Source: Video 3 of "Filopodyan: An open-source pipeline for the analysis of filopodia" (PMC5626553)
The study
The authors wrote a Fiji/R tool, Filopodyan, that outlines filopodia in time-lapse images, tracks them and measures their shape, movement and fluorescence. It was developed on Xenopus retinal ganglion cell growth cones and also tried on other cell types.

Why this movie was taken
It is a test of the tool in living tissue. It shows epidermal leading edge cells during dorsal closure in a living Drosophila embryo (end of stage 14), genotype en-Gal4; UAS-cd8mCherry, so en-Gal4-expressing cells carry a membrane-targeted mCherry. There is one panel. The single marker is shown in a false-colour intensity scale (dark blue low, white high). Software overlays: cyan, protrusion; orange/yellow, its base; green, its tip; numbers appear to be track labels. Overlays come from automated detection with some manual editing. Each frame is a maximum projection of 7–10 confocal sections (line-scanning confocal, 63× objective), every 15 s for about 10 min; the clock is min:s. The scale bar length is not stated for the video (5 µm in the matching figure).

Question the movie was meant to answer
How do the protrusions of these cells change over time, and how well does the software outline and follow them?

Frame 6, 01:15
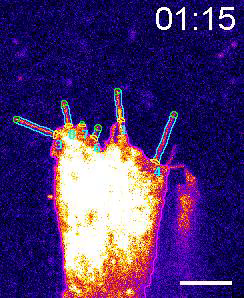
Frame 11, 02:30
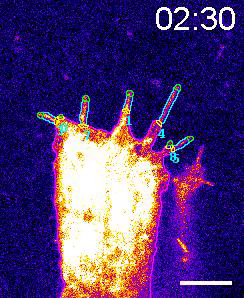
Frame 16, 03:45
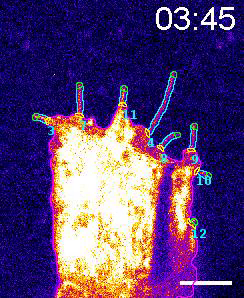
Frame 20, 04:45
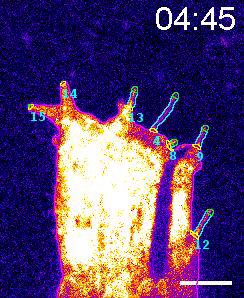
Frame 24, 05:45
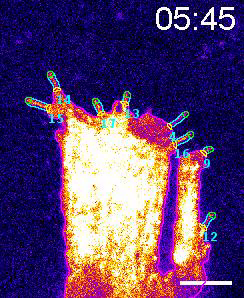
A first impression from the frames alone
Filopodia on two separate labelled fronts swing the same way over minutes. Seen: filopodium 4 stands at about 80 degrees to the horizontal at 00:45, about 60-65 at 02:30-03:45, about 56 at 04:45, about 36 at 05:45 and about 18 at 07:00. The shaft left after it joins 16 lies at roughly 8 degrees. Filopodium 9 on the other cell goes from about 84 degrees at 03:15 to about 63 at 04:45 and about 35 at 05:45, and its successor 20 is nearly flat. At the opposite corner, 14 leans the other way, so the fringe splays outward. The notes report single swings but not this slow shared sweep. Inference: the shafts may be carried by sideways flow of the lamella or by amnioserosa surface moving beneath them, or they may be steering. Whole-embryo rotation fits poorly because the stripe flanks barely rotate. Angles are rough readings from projections, and 9 to 20 may not be one filopodium.

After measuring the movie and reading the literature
Filopodium swings; shared swing not shown
In one fly embryo closing its back, one thin cell protrusion swings by about 60 degrees over about six minutes and ends up lined up with the direction its own cell edge faces, but the claim that a protrusion on the neighbouring cell shares the swing does not hold up.

What fails first. The claim needs a shared swing, repetition in other stripes and a marker of the surface beneath. The last two cannot be tested here. The first rests on one pair in one embryo and came out against it: angles of 4 and 9 both fall (r=0.90), but their frame-to-frame changes do not correlate (rho 0.23, p=0.43, low power), and filopodium 12 on the same neighbouring cell does not turn. Of six series measured, four lean clockwise, one anticlockwise and one is flat.

What is seen. During dorsal closure, front cells reach over the amnioserosa with filopodia. Filopodium 4, on the stripe shoulder, goes from 82 deg at 00:45 to 61 at 01:45, stays at 62-69 until 04:00, is about 55 at 05:00 and reaches 21 at 07:00, with errors of a few degrees. The bare shaft is visible in unannotated frames. It moves in steps, not one slow sweep. The first step keeps its projected length, so depth tilt alone is unlikely.

Filopodium 9 tilts by 15-20 deg while long enough to measure. Its larger turn is read from a stub of 1 um or less. Frame 26 has no filopodium there and 20 is born afresh, so 9 to 20 is not one filopodium.

Against its own edge, filopodium 4 changes behaviour. Early, 0-2 of 16 frames lie within 10 deg of the edge normal. From 04:15, 9-10 of 11 do, whichever of six edge measures is used. From 05:15 to 07:00 the shaft and edge turn together. But between 04:15 and 05:15 the edge holds or turns the opposite way, frame-to-frame changes do not correlate significantly, and at 08:00 the merged shaft is 17-20 deg off. So late alignment is seen; that the edge drives the shaft is inferred and untested. A pulling filopodium or simple relaxation to perpendicular fits too.

Background specks move up and slightly inward, unlike 4's tip, a weak test against carriage by the surface beneath. A thin bridge between fronts leaves coupling open.

The source paper shows one still of this movie (Fig. 2C) and gives no angles in the text read or the supplement. The nearest paper opened measures sideways drift, angle and fusion of actin bundles in fibroblast lamellipodia (PMC7296148); sweeping at similar rates is also known (PMC8960877). What remains new is one angle series from one filopodium in dorsal closure. A direct precedent in a paper I could not open is possible.

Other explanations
1. Amnioserosa surface carries the shafts (about 10%). For: the fringe looks splayed. Against: the few background specks tracked move up and slightly inward overall (left (21,54) to (32,39); right near (218,57) to (218,38)) while 4's tip moves down and right (173,78 to 187,127). Specks were matched by eye from peak lists and may not be amnioserosa, so this is a weak test.

2. Common steering along the body axis (about 7%). For: 4 of 6 series lean clockwise. Against: 1 leans the other way, 1 is flat, and changes of 4 and 9 do not correlate.

3. Coupling of the two fronts (about 10%). For: a thin bridge joins them around 04:15-05:00, when both 4 and 9 tilt. Against: one event; overlap in a projection is possible.

4. Change of depth tilt only (about 5%). Against: azimuth changes over 20 deg at near-constant projected length in the first swing. Late short shafts cannot be excluded; no z data.

5. Tracking or overlay artefact (about 3% for 4). Against: bare shaft visible at frames 1-3, 10 and 22. It does apply to the 9-to-20 link and weakens the last readings of 9.

6. Cause outside these (about 5%), such as filopodial twist or myosin pulling; not tested.

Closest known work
Nearest: PMC7296148 (opened, keyword passages). Actin bundles drift sideways in the lamellipodium of disk-shaped fibroblasts, mainly carried by the moving lamellipodium; their angles are measured and they fuse like a zipper. Same: shafts in a lamella change angle, drift and merge. Differs: cultured cells. Left as new: only an angle series of 1 filopodium in dorsal closure.

PMC8960877 (opened, keyword passages): filopodia sweep and rotate; 0.4 deg/s free, 0.1 deg/s in collagen. Filopodium 4 averages 7.9 deg/min (0.13 deg/s), within that range. Differs: cultured cells, tracked in 3D.

Dorsal closure, opened by keyword: PMC3992947 (lifetimes and protrusion types in en-Gal4 stripes), PMC7665897 (counts, lifetime 5.77 min in controls), PMC9102720 (number and length), PMC5339884 and PMC6469929 (filopodia formation, segment matching). No filopodium angle series in the passages read. Millard and Martin 2008, cited in a check on filopodial interactions during zippering, could not be found by search, so prior description there is possible.

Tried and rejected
Automatic shaft fits: one returned nothing; the other agreed with hand angles for long shafts of 4 (70, 66, 64, 52, 58, 42, 30 deg at frames 6, 8, 11, 18, 19, 23, 28) but gave wrong angles for short stubs and near labels (e.g. 76 deg at frame 20). Edge normal for 9 unusable (poor linearity). Edge following as the cause of the whole swing: rejected for the early part and not supported frame to frame. Whole-tissue rotation: rejected. Passive carriage: weak test, not supported. No repeated frames by frame difference. Not possible here: z-stacks, an amnioserosa or actin marker, other stripes or embryos.

